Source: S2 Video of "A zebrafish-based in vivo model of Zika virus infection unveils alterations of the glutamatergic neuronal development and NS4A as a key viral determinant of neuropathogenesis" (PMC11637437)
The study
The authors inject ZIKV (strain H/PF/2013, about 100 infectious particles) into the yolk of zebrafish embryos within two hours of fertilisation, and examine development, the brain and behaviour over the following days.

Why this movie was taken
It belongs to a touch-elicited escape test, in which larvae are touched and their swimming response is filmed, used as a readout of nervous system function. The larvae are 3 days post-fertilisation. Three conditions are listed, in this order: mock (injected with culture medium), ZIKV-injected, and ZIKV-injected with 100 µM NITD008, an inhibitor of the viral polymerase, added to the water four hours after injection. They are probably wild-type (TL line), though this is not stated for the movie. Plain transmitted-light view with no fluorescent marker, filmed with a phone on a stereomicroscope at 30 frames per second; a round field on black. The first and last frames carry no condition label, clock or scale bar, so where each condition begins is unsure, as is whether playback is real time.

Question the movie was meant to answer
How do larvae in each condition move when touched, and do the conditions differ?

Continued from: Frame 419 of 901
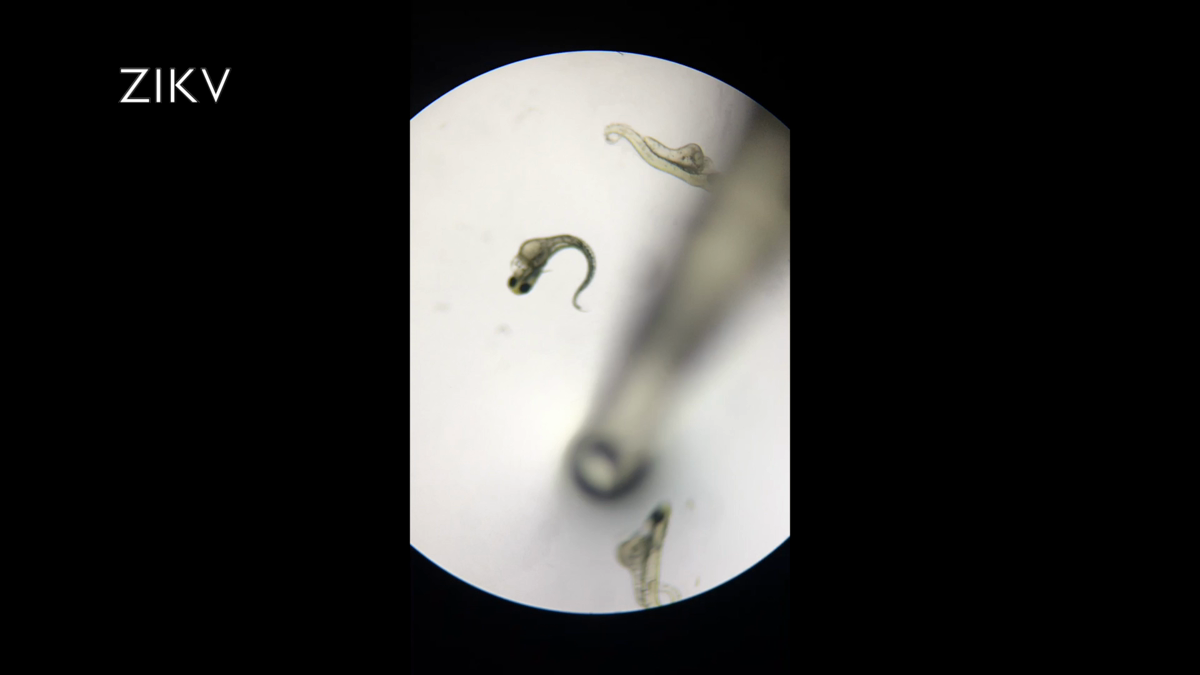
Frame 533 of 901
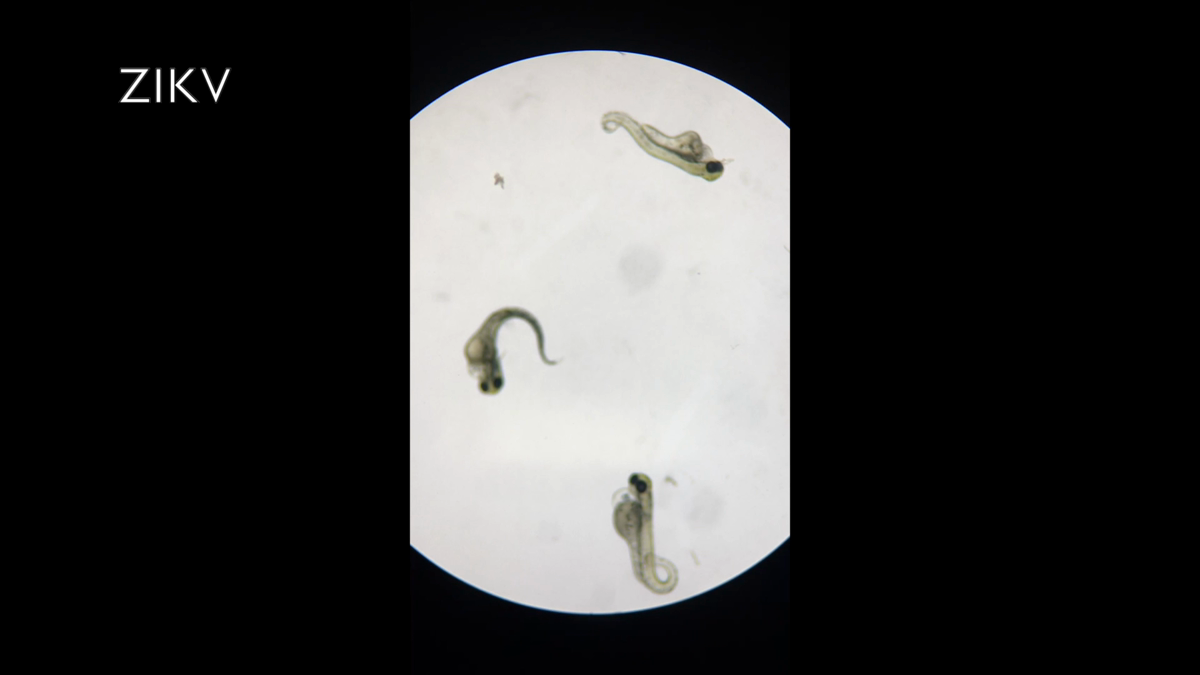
A second infected larva, the strongly arched one in the middle, is now touched, and it too makes no escape swim. The first larva stays at rest near the field edge. As the probe comes close at frames 433-437, the arch looks flattened and kinked, and it is rounded again when the probe backs off. The uppermost larva's outline is also distorted where the probe crosses it, so this is mainly light bent by the disturbed water surface, not muscle.

The probe reaches the outer, yolk side of its trunk by frame 467 and rests there for about 0.3 s (if playback is real time) without any response. From frame 477 to 487 the probe advances, and the larva travels more than half a body length with it, turning slightly, and stops once the probe leaves it. Its arch keeps its shape throughout. Movement locked to the probe means pushing rather than swimming, although a very weak tail beat cannot be excluded. The larva then rests for over a second, without the renewed bouts of the mock leader.

Two infected animals have now failed to escape from contact that should excite Rohon-Beard neurons. This strengthens a touch-response deficit, but sensory, circuit, muscle and body-shape causes remain inseparable. The uppermost larva was not clearly touched, so its stillness says little.

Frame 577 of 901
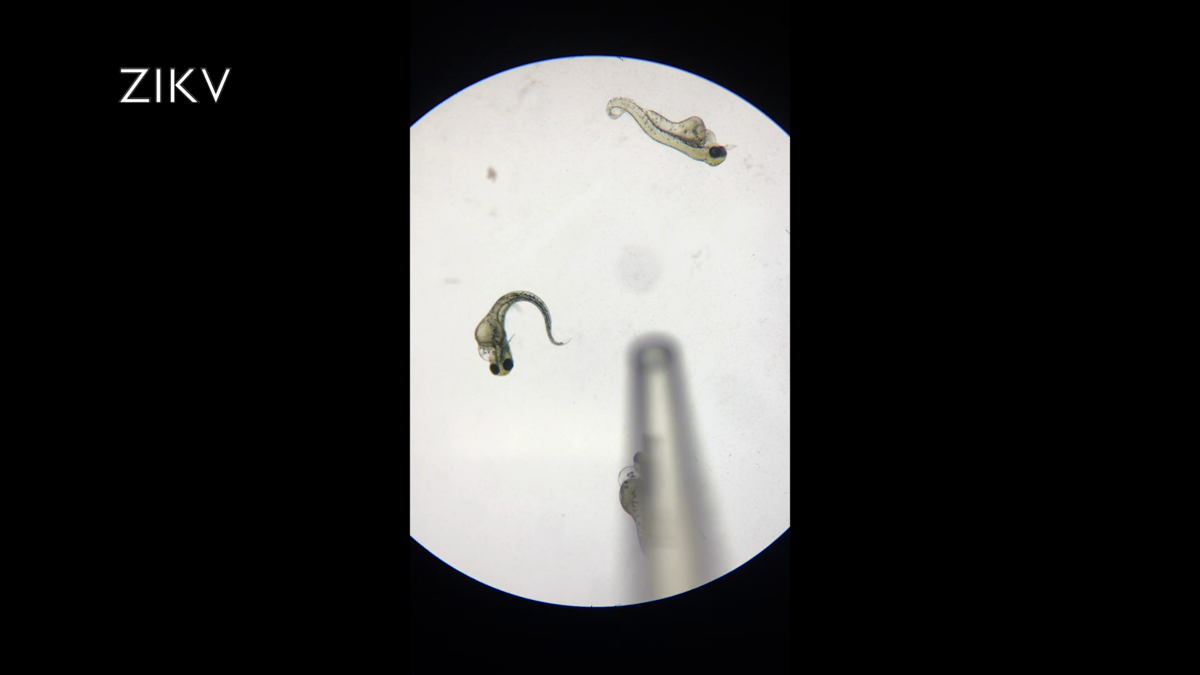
The infected larvae remain at rest, with no spontaneous swimming for about 1.5 s if playback is real time. This says little about the reflex, because no new touch is visible and resting mock larvae also held still. Their small shared shift fits movement of the dish and refocusing.

The sharper view strengthens the malformation reading. The larva nearest the probe keeps the same tail loop, curled toward its back, until the probe hides it, and its clear pericardial sac still bulges in front of a bulky yolk. That supports oedema, probably from poor heart output or fluid balance, though neither is measured. Pigment cells dot its yolk and trunk, so the neural crest still produced them.

By frame 577 the blurred probe lies above this larva, probably out of contact. Its visible yolk and pericardial sac have hardly moved, so it has not fled from the probe's shadow or stirred water. That is a weak test, since visual and flow-evoked escapes are still immature or variable at this age.

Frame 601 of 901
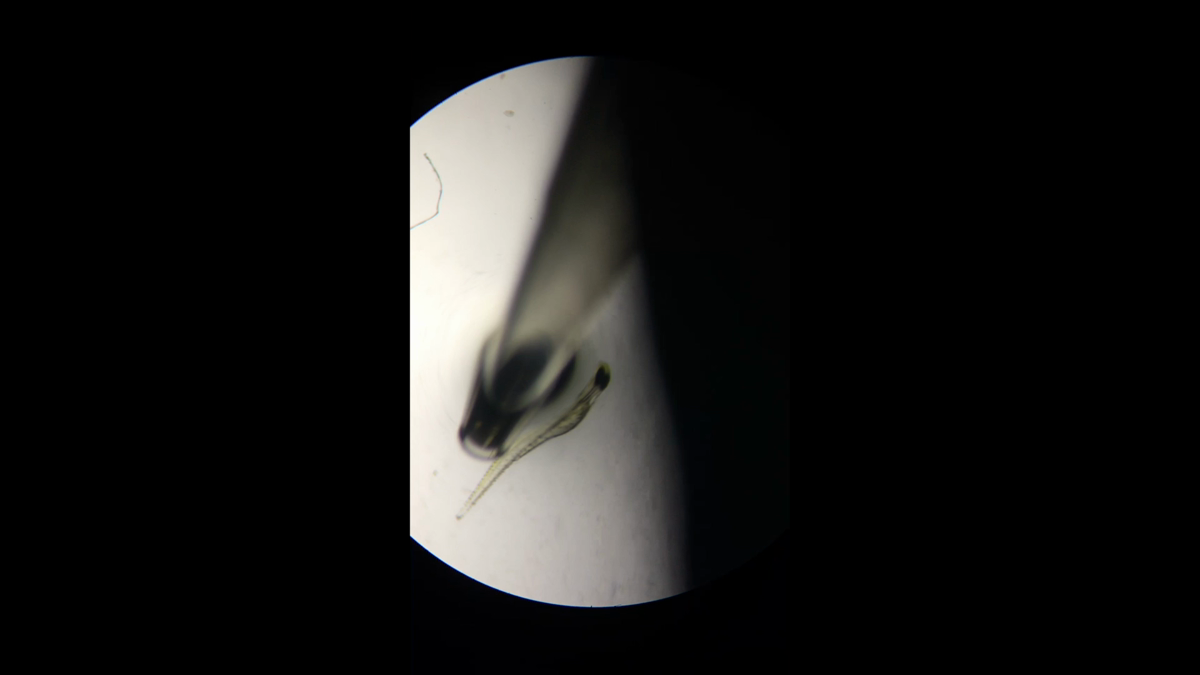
The infected larvae stay at rest until their segment ends. At frame 579 the probe dips into the water close to the larva that was touched first. For that moment its body looks tilted and its eyes drawn out, but by frame 581, with the probe lifted, its pose is as before. Bent light explains this, and it made no escape from the disturbance. The probe then enters the water between the larvae without clearly touching any. The middle larva's tail arch looks narrower at frames 591 to 597, but its head stays put and the surface around the probe is distorted, so this is not good evidence of a muscle response. Two infected larvae were therefore clearly tested by touch, and neither escaped.

By frame 601 the scene has cut to a new larva, presumably ZIKV-infected and treated with NITD008, though no label confirms this yet. Its trunk and tail are nearly straight, its yolk tapers back along the body, and no swollen pericardial sac is evident. If the identity holds, this fits blocked viral replication sparing axis and heart development, but one larva cannot establish rescue. A straighter tail should also push water better. The probe overlaps or lies beside the tail, so contact, and any response, cannot yet be judged.

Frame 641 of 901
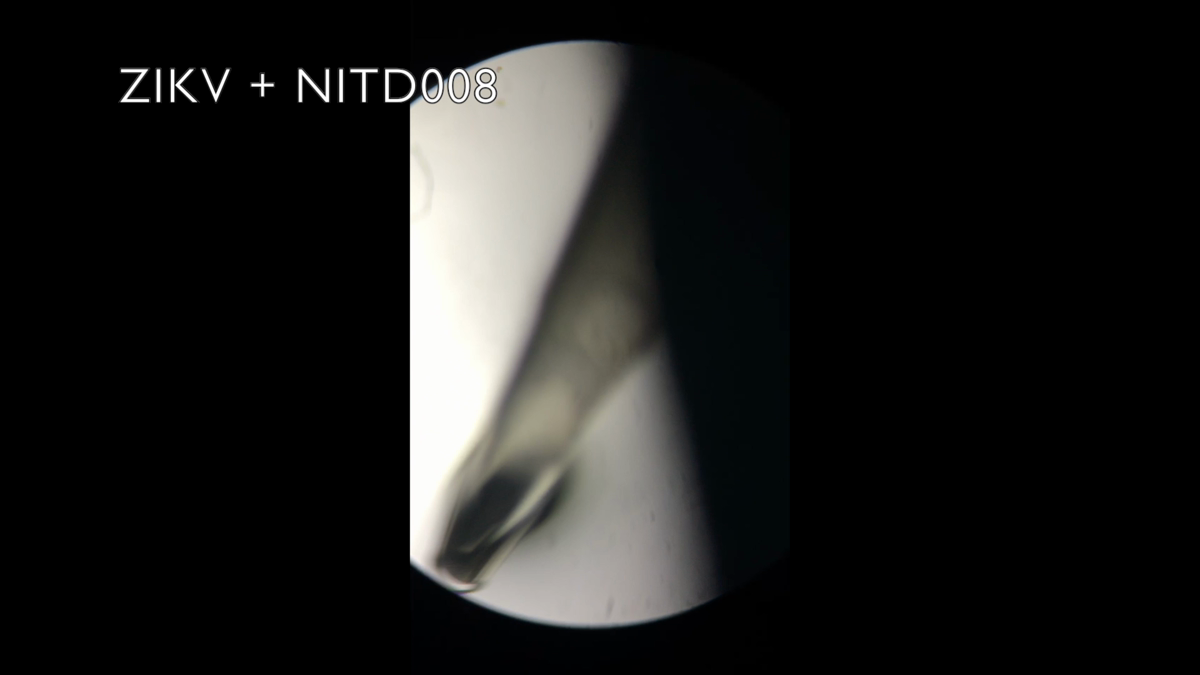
The NITD008-treated infected larva, its condition now confirmed by the label, most likely makes a fast escape. It first lies still on its side while the probe moves clear of it. The slight trunk bend at frame 601 is gone by frame 608, so that was probably light pressure or distortion by the water surface around the probe, and it triggered no swim. The probe then returns beside the tail by frame 628. By frame 634 (about 0.2 s later if playback is real time) the larva has left, with only a faint smear near its former place that may be its body in rapid motion, and at frame 641 it is still out of sight.

Contact itself is not resolved, so touch or stirred water could have been the trigger, and the probe may hide part of the view. A swim this quick would need working sensory endings, spinal circuits and trunk muscle. It resembles the mock departures, but its straight body also helps it swim, so spared neural function cannot be separated from spared shape.

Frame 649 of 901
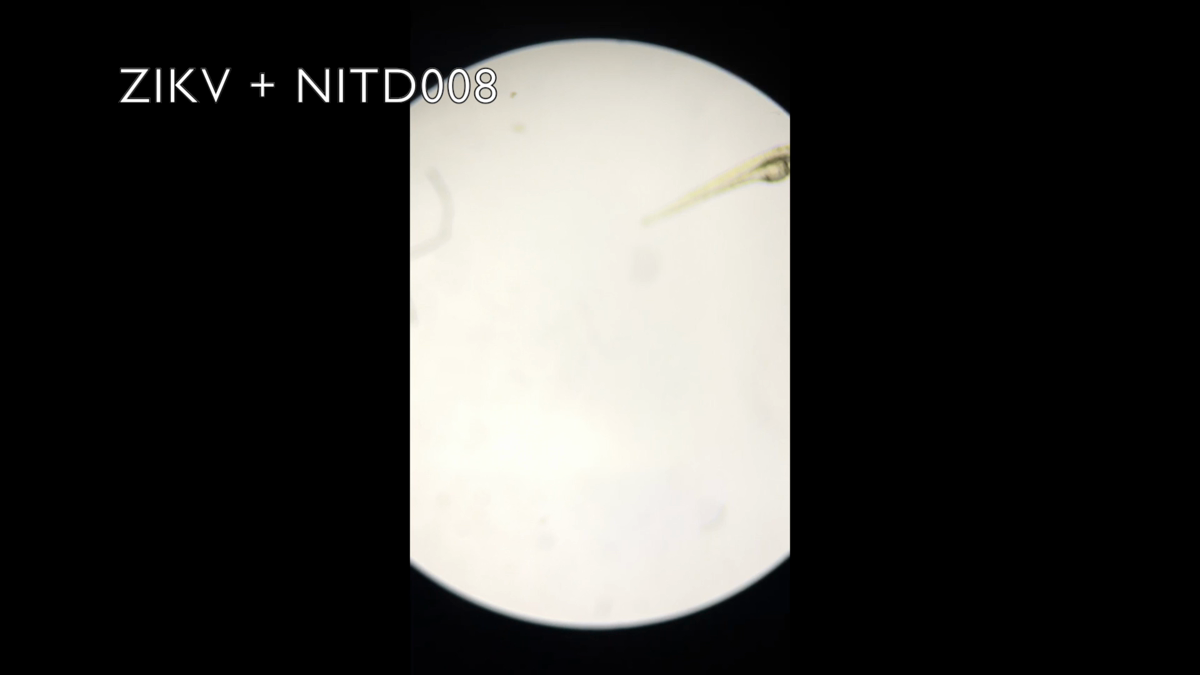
The NITD008-treated larva is probably at rest again after its escape. A larva, most likely the same one, appears as the probe withdraws, and its tail hardly moves from frame 644 to 649 apart from a slight drift like that of debris in the dish. Its head lies beyond the field edge with the tail trailing straight behind, as expected after headfirst swimming. At frame 641 the probe and its dark shaft covered this spot, so concealment explains part of the disappearance, and the swim may have ended before then. The probe tip was then far away on the other side of the field, which makes carriage less likely, though the path was not seen.

The straight tail means the last bend had relaxed, consistent with a self-ending spinal swim program like that of the mock larvae. The tail also lacks the hooks of the infected group, supporting a spared body axis. The heart region is out of view, so oedema cannot be rechecked.

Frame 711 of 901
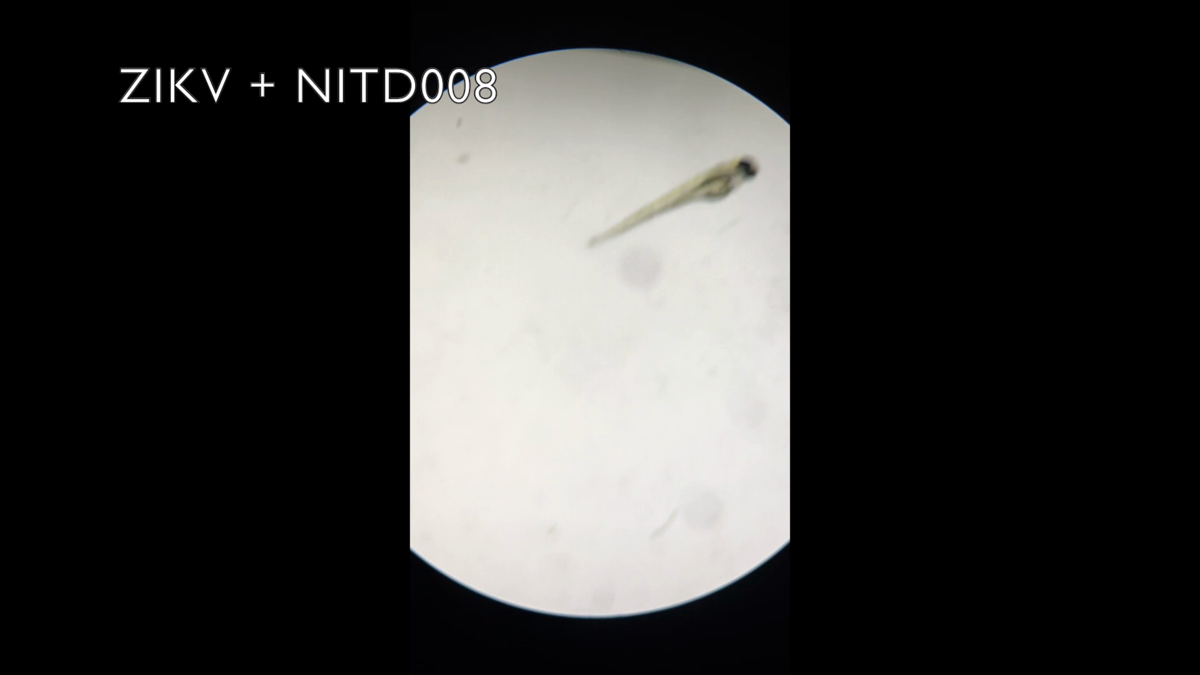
The NITD008-treated larva stays at rest for about 2 s if playback is real time, with no further swimming bout. Its apparent tailward slide after frame 690 matches the shift of nearby debris in both direction and distance, so the dish was moved to bring the larva back into view. The straight trunk and tail show no sign of bending, as expected if the spinal swim circuit is silent between stimuli. No probe touches it, so this stillness is no evidence of a deficit.

The move brings the head and heart region back into view. The body axis is straight, the eye is darkly pigmented, and the yolk looks more compact than in the infected larvae. No large, clear pericardial sac bulges in front of the yolk, although mild oedema could be hidden by the blur. This fits the idea that blocking the viral polymerase spared axis and heart development, but it still comes from probably the same single animal.

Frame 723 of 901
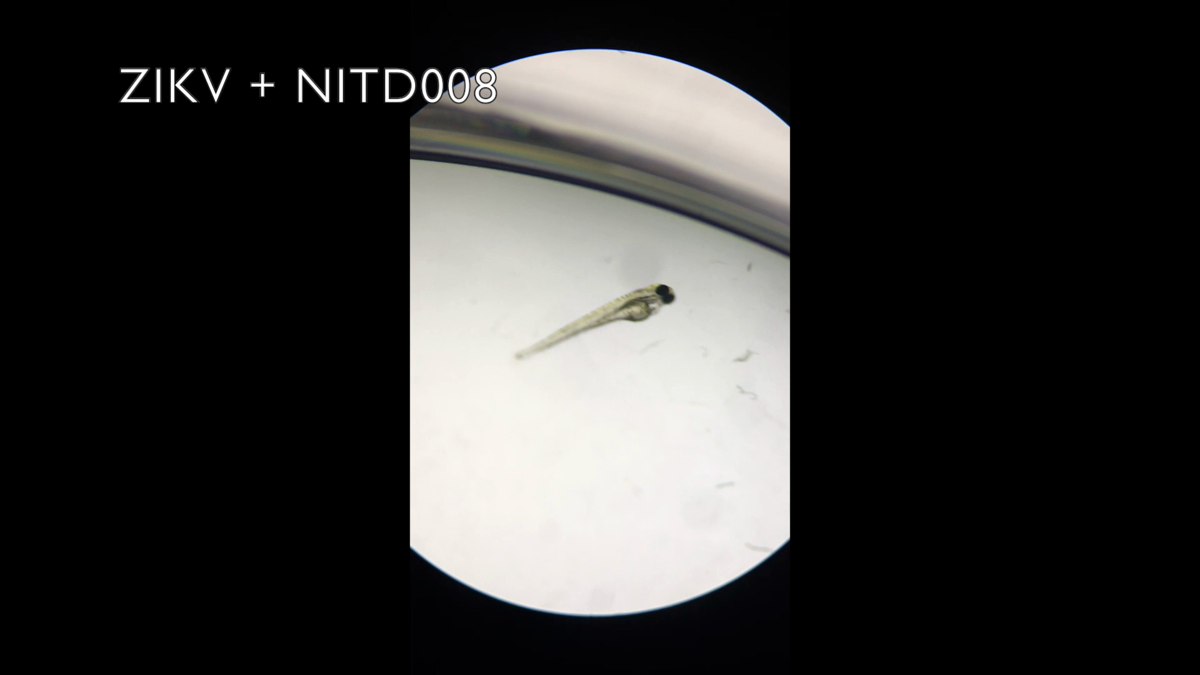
The NITD008-treated larva remains at rest. It shifts together with the debris and the dish wall, so the dish was moved and refocused. Its trunk and tail stay straight, and no probe touches it.

The wall now seen ahead of its head is roughly half a body length away. If the larva has not drifted since its escape, it stopped in open water. That fits a swim bout ended by the spinal and hindbrain circuits rather than by collision, although a rebound cannot be excluded.

The sharper view strengthens the evidence for spared body form: the yolk is compact and tapers into a thin extension along the trunk, and only a small clear space lies between head and yolk. This could be a normal pericardial cavity or mild oedema, but not the swollen sac of the infected larvae. Both eyes show while the yolk lies to one side, so the body is partly rolled, as is common before the swim bladder inflates.

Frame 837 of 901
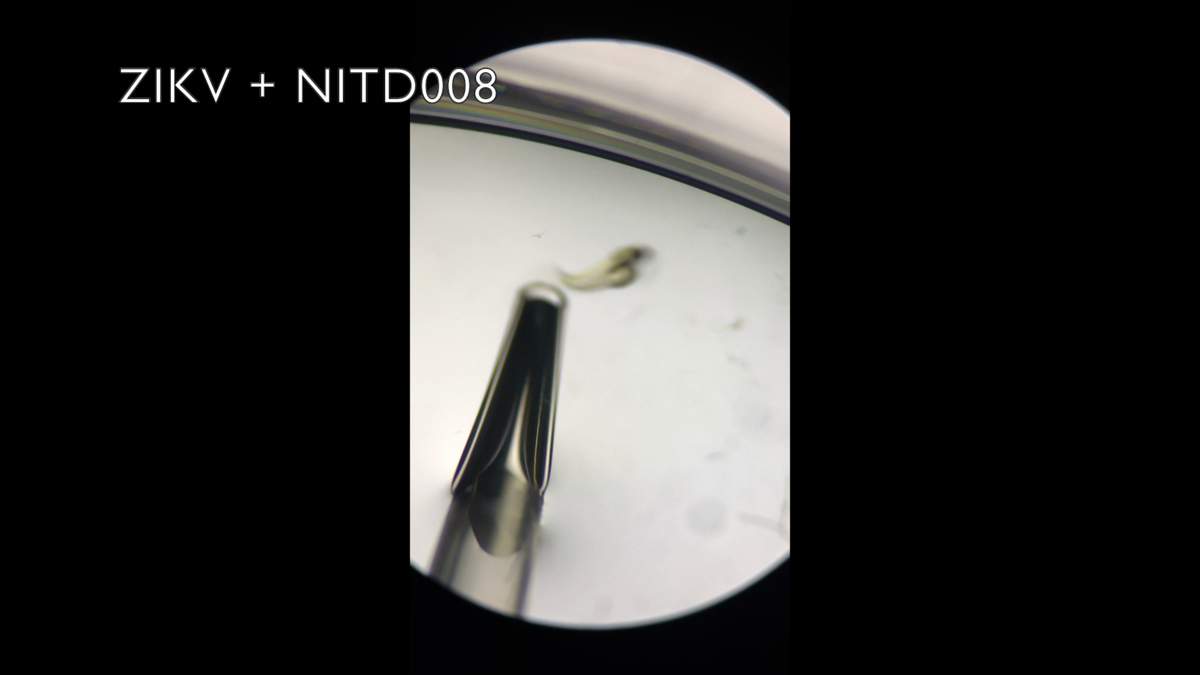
The NITD008-treated larva is now bending strongly as the probe pushes against its tail, most likely at the start of a touch-evoked escape. For about 3.7 s (if playback is real time) it rests with a straight axis, shifting only with the dish, and the probe's approach does not move it. The probe tip lies close beside the tail from frame 829 and overlaps it at frame 835, with the body still straight. By frame 837, at most 0.07 s later, the body is curved, the tail has swung toward the head, and the head and tail tip are smeared while the debris is sharp, so the body is moving fast.

The probe moved only slightly over those two frames and does not touch the head, so pushing could add to the tail swing but hardly explains the curved trunk and blurred head. They favour an active bend, from Rohon-Beard input driving motor neurons and trunk muscle on one side. Some of the shortening may be body roll.

Unlike the infected larvae's fixed hooks, this curve appeared within two frames on a straight axis. Whether it propels the larva is not yet shown.

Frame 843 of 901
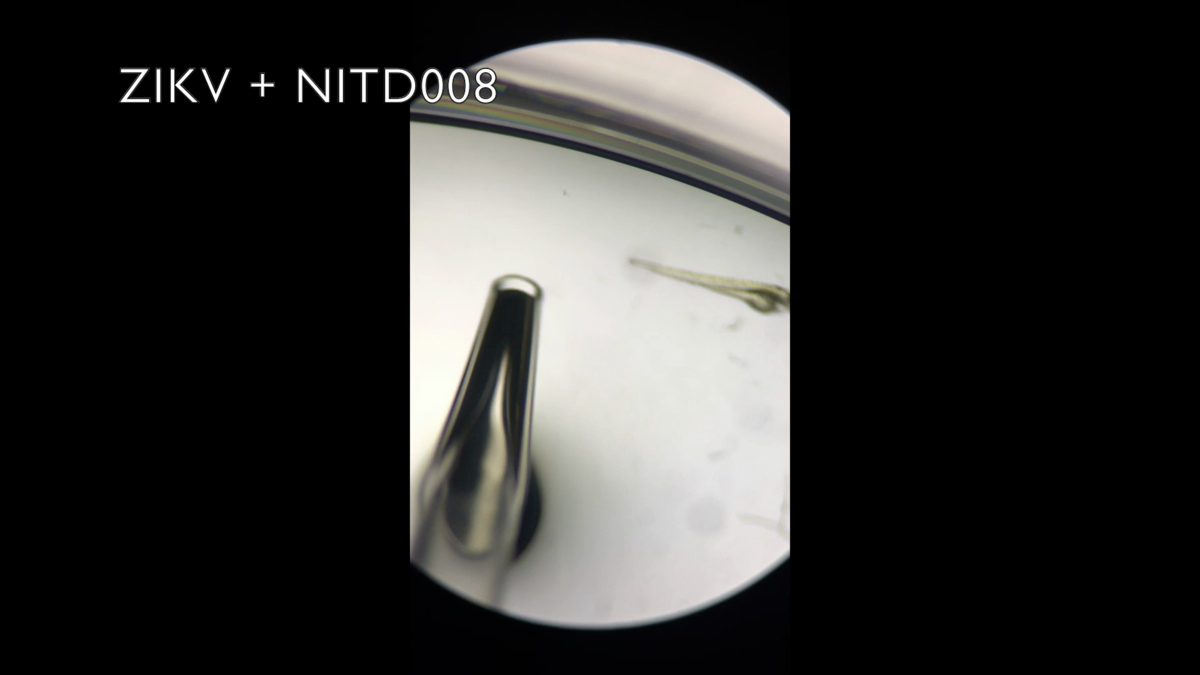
The NITD008-treated larva makes a clear touch-evoked escape, so the curve at frame 837 was at least partly an active bend. By frame 839 (about 0.07 s if playback is real time) its trunk has straightened, its heading has turned toward the open water, and its head has advanced more than half a body length. It gains about another quarter body length by frame 840. The probe stays nearly still, backing off slightly, and the wall and most debris hold position, which rules out carriage. One particle near its starting place drifts toward the wall, probably in water thrown by the tail.

This sequence fits one-sided trunk contraction followed by a propulsive return stroke, though individual beats are too fast to resolve. By frame 843 the larva has slowed sharply, so thrust has probably ended and drag is stopping it.

The speed resembles the mock escapes and shows a working path from touch to muscle in this animal. Its straight body also aids thrust, so spared neural function and spared shape remain inseparable.

